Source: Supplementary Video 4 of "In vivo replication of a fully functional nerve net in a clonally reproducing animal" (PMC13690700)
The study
The authors use the freshwater polyp Hydra vulgaris (strain AEP), which reproduces asexually by growing a bud on its body column. They follow how a nerve net forms in the bud and when the bud's behaviours appear, using transgenic lines, calcium imaging, cell ablation and behavioural recordings.

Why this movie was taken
It belongs to the description of spontaneous contractile behaviour in budding polyps. It shows a parent polyp with an attached late bud (stage TP6: elongated tentacles and a constriction at the bud's base), with no stimulus mentioned. It is a single colour view on a dark background, with no fluorescent marker. Genotype is not stated for this movie. The authors score a contraction by body column shortening, lateral expansion and tentacle retraction, separately for parent and bud. In the methods, such recordings were made at 18 °C at 0.1 frames per second; whether this file keeps that interval is not stated. No clock or scale bar is visible in the first and last frames.

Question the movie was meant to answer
During spontaneous behaviour, do the parent and its attached bud contract, and how do their movements relate in time?

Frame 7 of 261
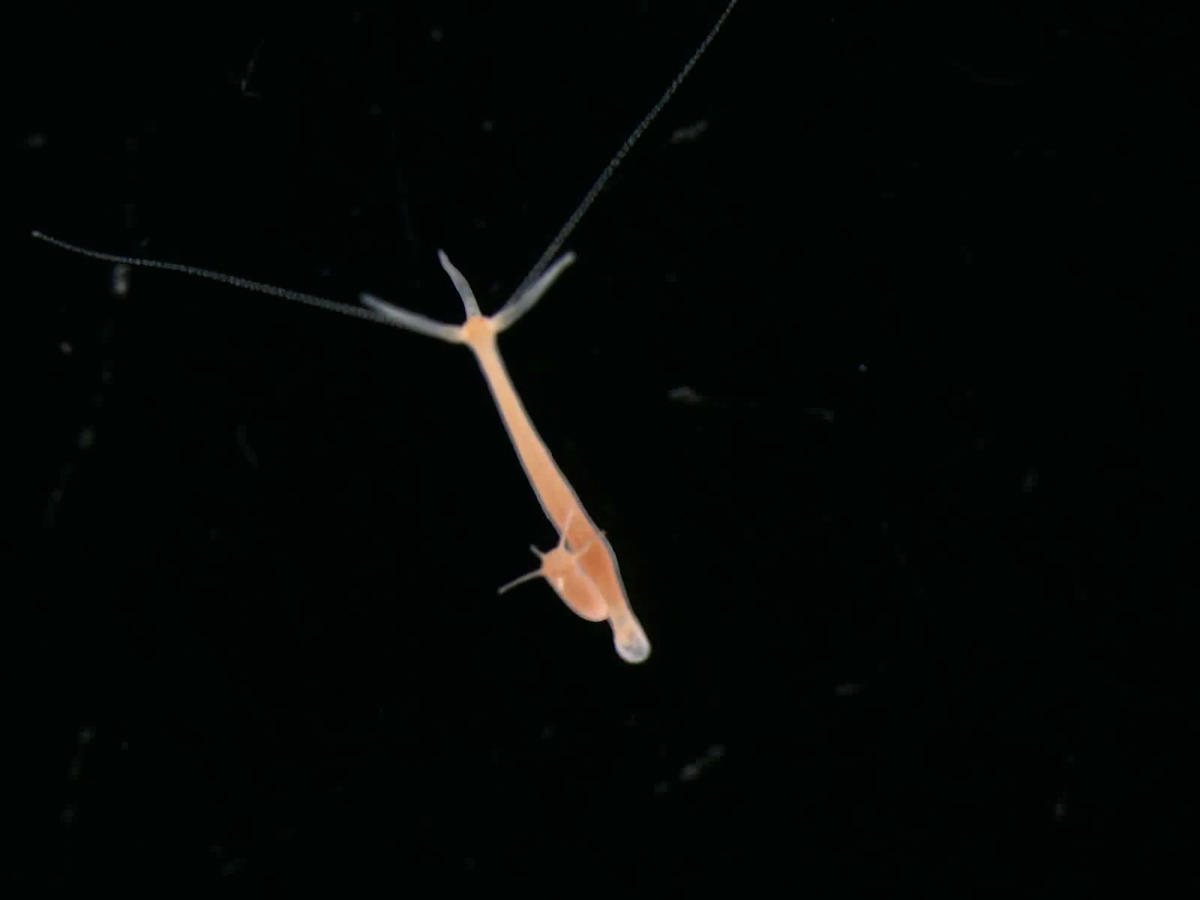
This is a Hydra building a second animal from its own body wall. Parent and bud are each a tube of two epithelial layers whose cells are also the muscle: ectodermal fibres run lengthwise and shorten the column, while endodermal fibres run around it and help lengthen it. From other work, a diffuse nerve net drives spontaneous contraction bursts, with electrical coupling between epithelial cells helping the contraction spread. The bud starts as parental tissue, so its layers, and at first its gut cavity, are continuous with the parent's; its nerve net has to form as it grows. The movie asks whether the late bud contracts on the parent's schedule, as a branch of one conducting sheet, or on its own.

The parent is still long and slender but is already shortening: over the opening frames its head has come about a tenth closer to the foot, so its lengthwise muscle is probably active from the start of the record. Two tentacles stretch into very thin, beaded threads, the beads probably batteries of stinging cells, while three others are held shorter. The bud sits just above the pale peduncle and foot, with a distinct head, several short tentacles and a plump body narrowing toward the parent, consistent with TP6. Whether that plumpness is partial contraction or its resting shape cannot be judged from a single frame.

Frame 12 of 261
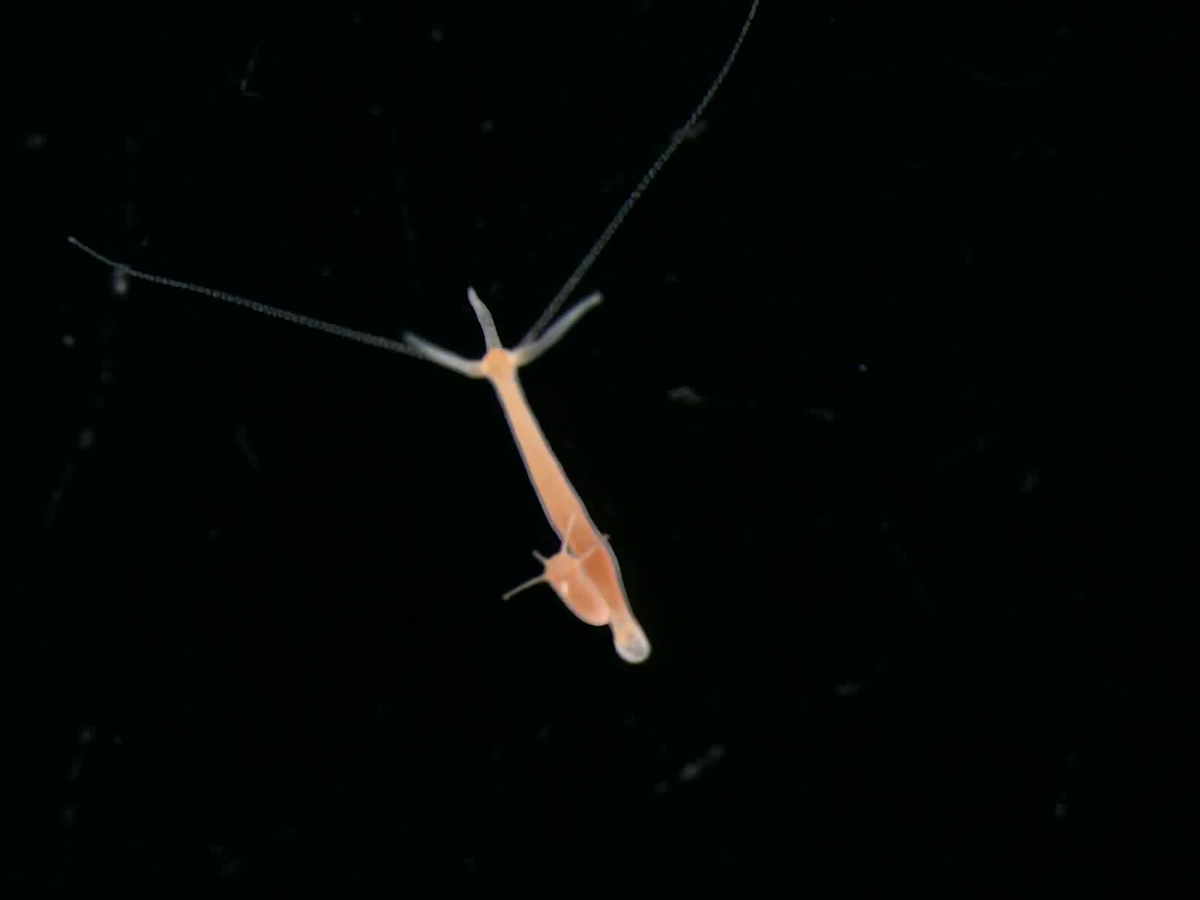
The parent continues to shorten its column while its foot stays anchored. The head moves toward the foot by roughly a tenth of the column's length, at about the same pace as in the opening frames, and the upper column thickens slightly. The ectodermal muscle processes are probably shortening against a gut cavity of nearly constant volume, so the column widens as it shortens. The steady progress could be closely spaced weak contraction pulses or a slow change of tone; the frames show no electrical activity.

The tentacles have not joined in clearly: the long threads are drawn along with the head but stay greatly extended, so this is not yet a full contraction by the authors' criteria. The bud shifts slightly toward the foot with the wall that carries it, but neither its body nor its tentacles shorten clearly. So far, the parent's shortening has no obvious active counterpart in the bud.

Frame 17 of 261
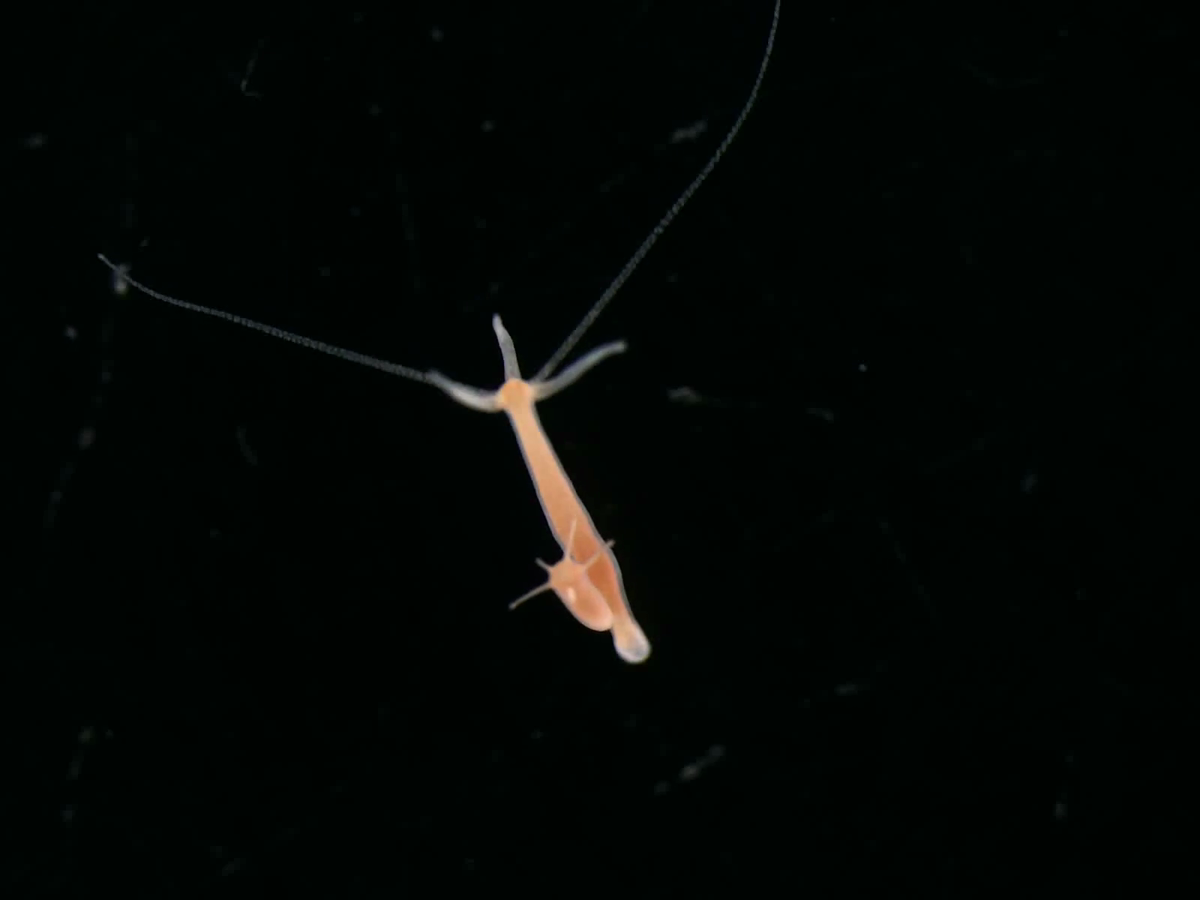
The parent keeps shortening toward its anchored foot, losing roughly another tenth of its column length. The head descends at nearly the same pace as before, and the column above the bud becomes a little stouter. This sustained shortening fits maintained or closely repeated activation of the lengthwise ectodermal muscle; its evenness does not separate contraction pulses from a steady rise in tone. Most of the length is lost above the bud, while the peduncle and foot hardly change.

The parent's tentacles still lag behind the column: the shorter ones keep nearly their length, and the visible long thread is mainly towed by the head. Tentacle muscle is therefore not yet strongly engaged, probably because it is recruited separately or later.

The bud is carried slightly footward. Its body may be marginally shorter, but its tentacles stay extended and it does not clearly widen, so passive movement or tilting explains this as well as a weak contraction would.

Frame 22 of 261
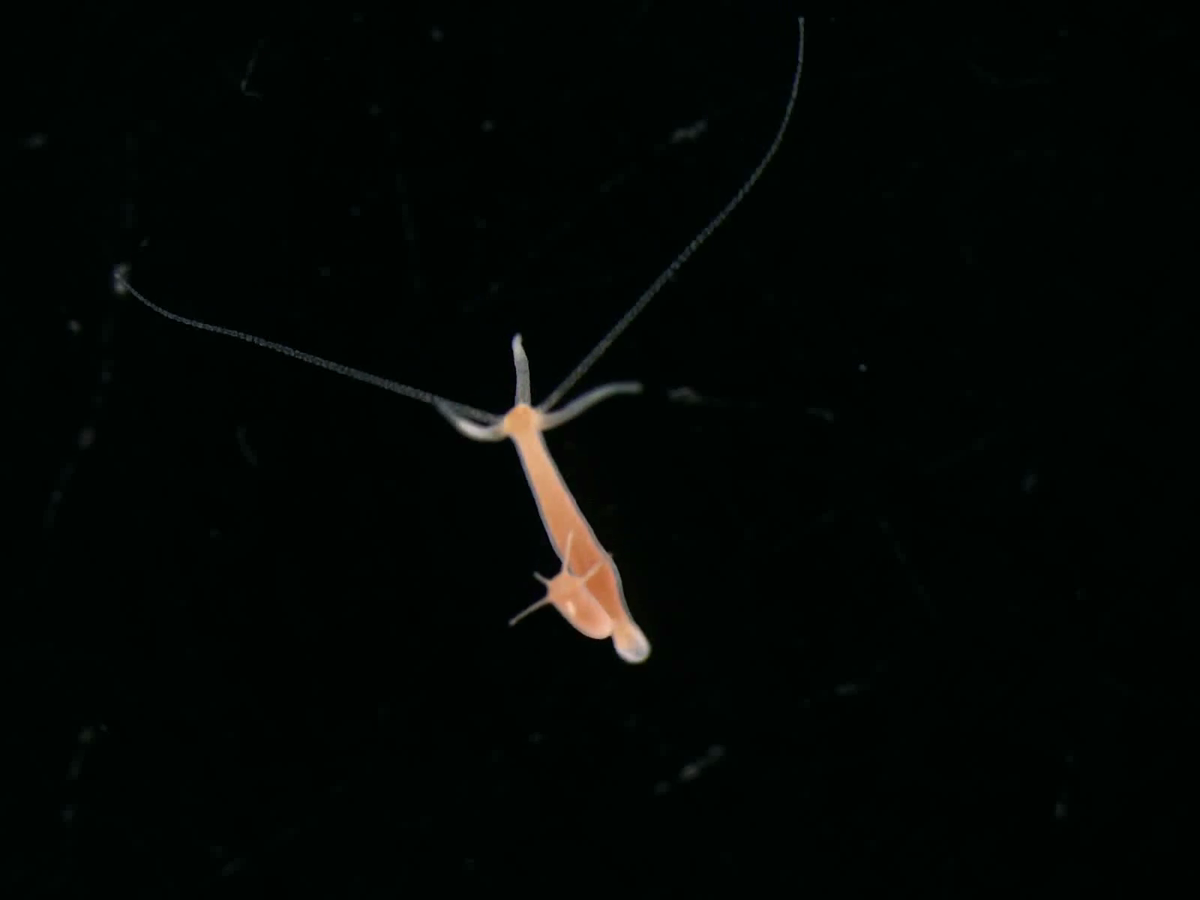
The parent continues its slow contraction: the head moves toward the fixed foot and the column loses nearly another tenth of its length. The pace now eases by about a quarter compared with before, so the drive to the lengthwise ectodermal muscle may be weakening, or the wall and gut contents may be resisting more. The apparent unevenness between single frames comes from repeated frames in the record and says nothing about pulses. The column thickens only slightly, as expected when a fluid-filled tube shortens this little.

The parent's tentacles still do not retract. The shorter ones keep their length, and one swings outward as the head descends. One long thread's tip now comes into view because the whole thread is being drawn footward. Column and tentacle muscle therefore remain largely uncoupled in this phase.

The bud again moves footward with the parental wall. It may foreshorten slightly, but its visible tentacles keep their length and its body does not clearly widen, so carriage or tilting remains the simpler explanation, and an independent contraction is not shown.

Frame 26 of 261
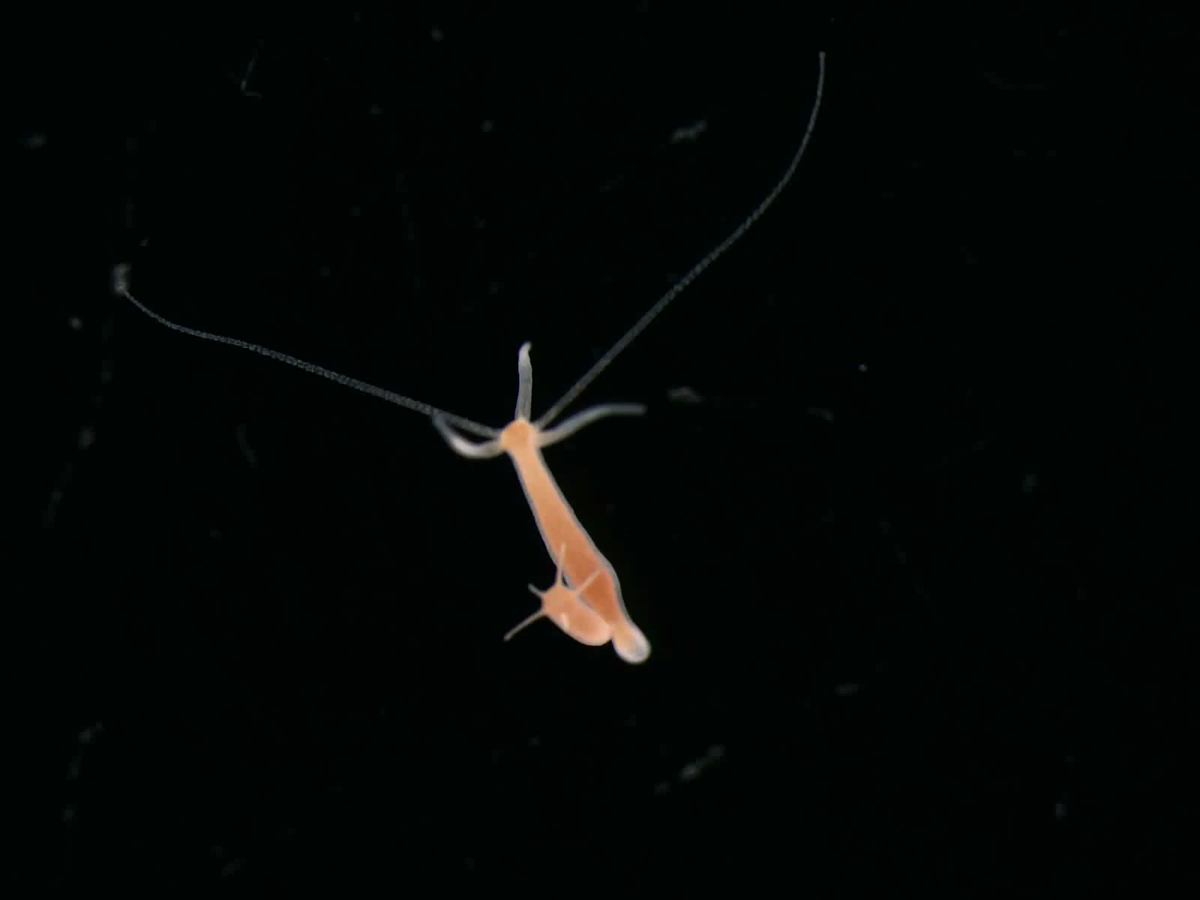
The parent is still shortening its column through its lengthwise ectodermal muscle, but less strongly: the head descends only about a twentieth of the column length toward the fixed foot, in small, fairly even steps. The pace gives no further support to separate contraction pulses, and sustained tone would explain it equally well.

The tentacles still show no retraction. The short ones keep their length, and one long thread swings as its base is towed footward without losing appreciable span. The other thread's tip stays beside a particle while its base descends, so it is probably stuck there and passively pulled by the column.

The bud's movement now reads more clearly as tilting. Its head moves farther footward than its base, turning its body away from the parent's axis, while its length and tentacles remain nearly unchanged. The shortening parental wall probably reorients the bud, with no clear contraction of its own yet.

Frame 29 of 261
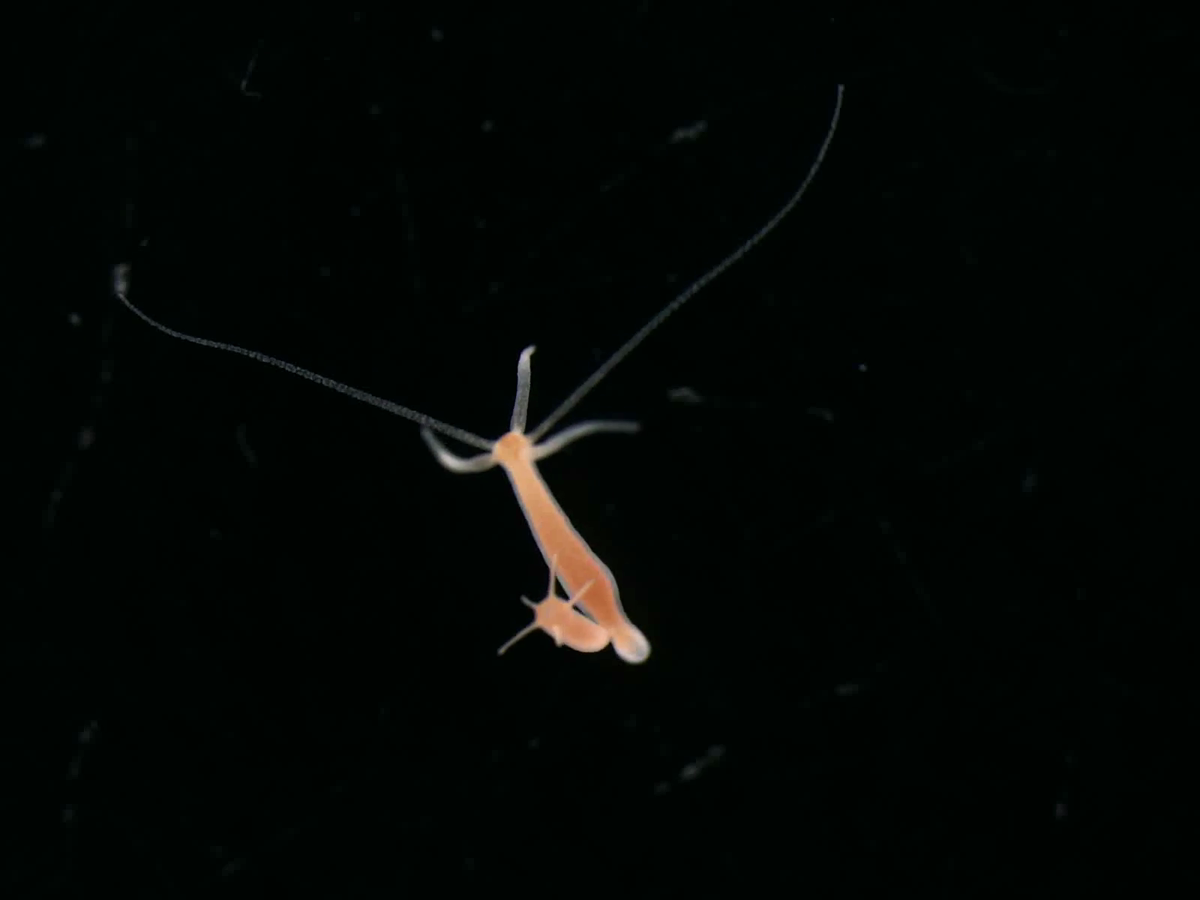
The parent's lengthwise ectodermal muscle is now shortening the column only slowly, by about 3% over these frames. Part of the apparent step and pause is a repeated frame, so this looks like a low, continuing drive and does not show a discrete pulse. The head also drifts sideways, away from its former axis, so the column is beginning to lean as well as shorten. The column does not re-extend, so some tension is probably being kept.

The tentacles remain uninvolved: the free long thread swings sideways without losing span, and the short ones keep their length.

The bud turns further from the parent's axis, by roughly ten degrees, widening the gap between the two bodies, while bud length and tentacles stay unchanged. This supports passive tilting by the shortening and leaning parental wall, although one-sided muscle action at the bud's base could also contribute.

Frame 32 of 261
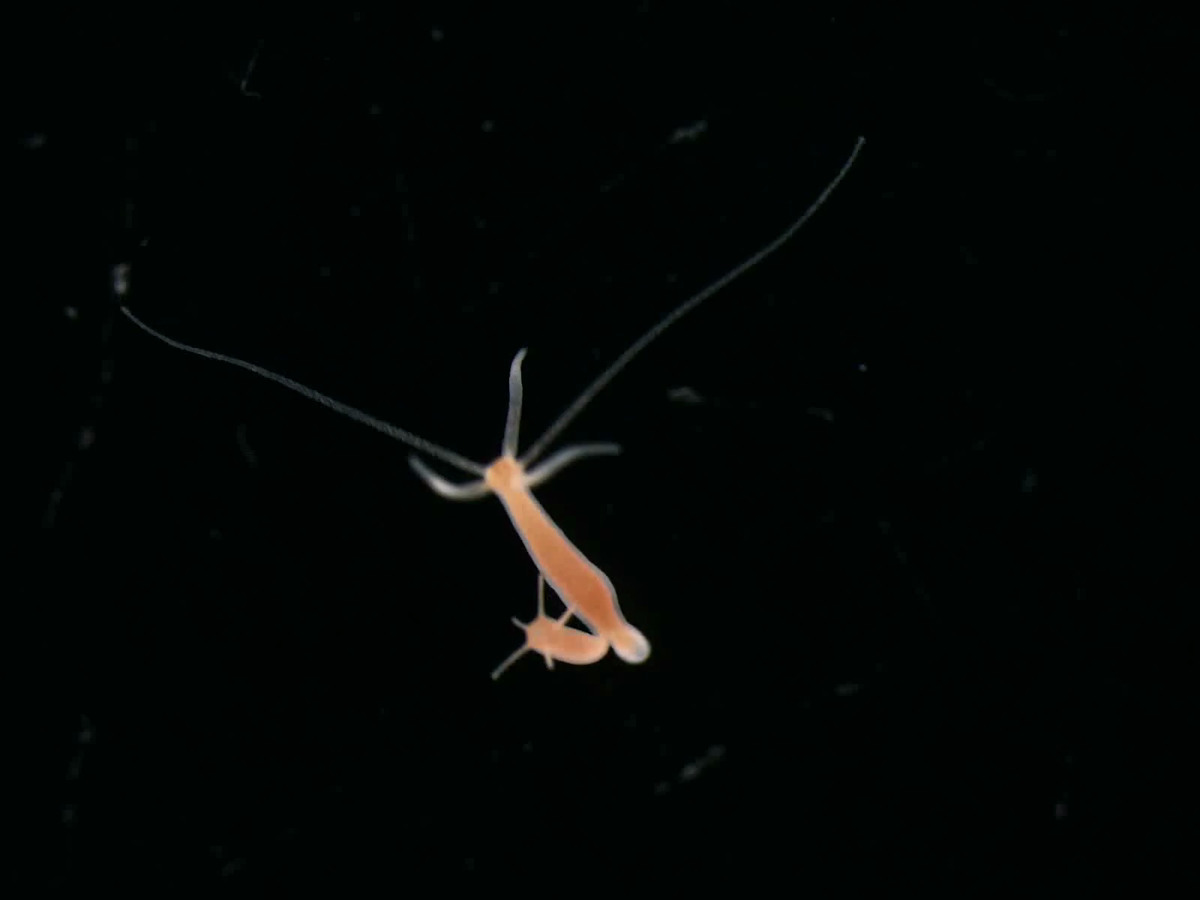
The parent's lengthwise ectodermal muscle begins to shorten the column faster. The head creeps footward at the slow earlier pace over two frames, then moves several times farther in the last one, for a total loss of about 7% of column length. Even allowing for uneven frame timing, that last move is larger than any comparable one in the preceding slow phase, so the drive is probably rising again on top of retained tension. The middle and lower column looks slightly stouter, probably as gut fluid pushes the shortening wall outward.

The tentacles still do not retract. The tip of the long thread beside the particle now pulls away from it, and because the thread keeps nearly its span, towing by the descending head probably freed it.

The bud swings further from the parent's column, mostly during the parent's larger move. Its body does not shorten and its tentacles stay extended, so passive tilting by the parental wall remains the best reading, and no bud contraction is visible yet.

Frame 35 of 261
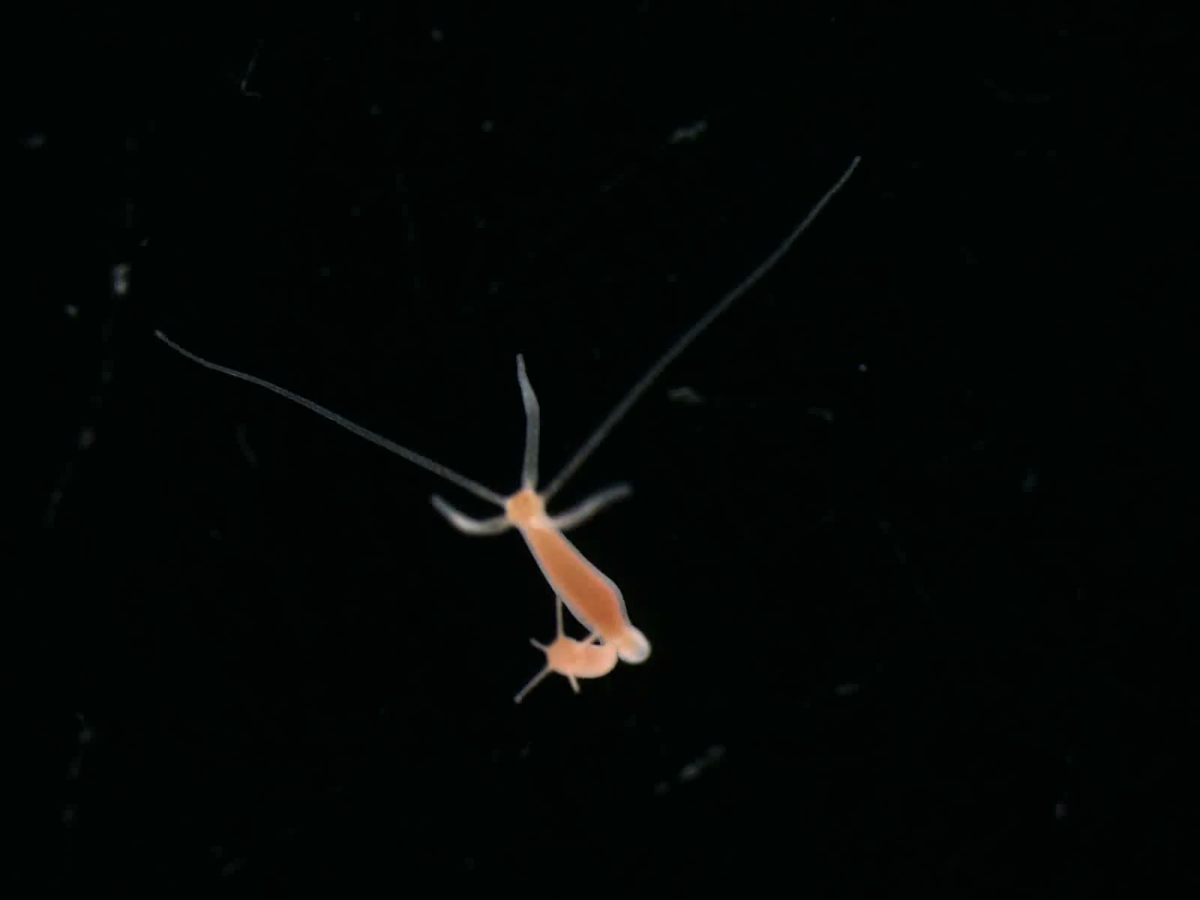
The parent's lengthwise ectodermal muscle now contracts fast, bringing the head footward by about 17% of the head-to-foot length. The head covers more ground per frame than at any earlier time, several times the pace of the slow phase before. This surge over a continuing slow shortening fits a burst of stronger contraction pulses adding up before the wall can relax, although separate pulses cannot be resolved. The lower column stays broad.

The parent's tentacles still do not retract clearly. The long threads lose only a few percent of their span, one straightening as its base is pulled away from its tip, and the upright short tentacle even looks longer, probably because its tip trails behind the descending head.

The bud now shows its first noticeable change in body length: its head moves closer to its base by roughly 15%, and its body becomes more compact and curved during the parent's shortening. Passive tilting alone therefore explains less than before. A weak, concurrent bud contraction is plausible, but its widening is slight and its tentacles stay extended, so bending or foreshortening remains possible.

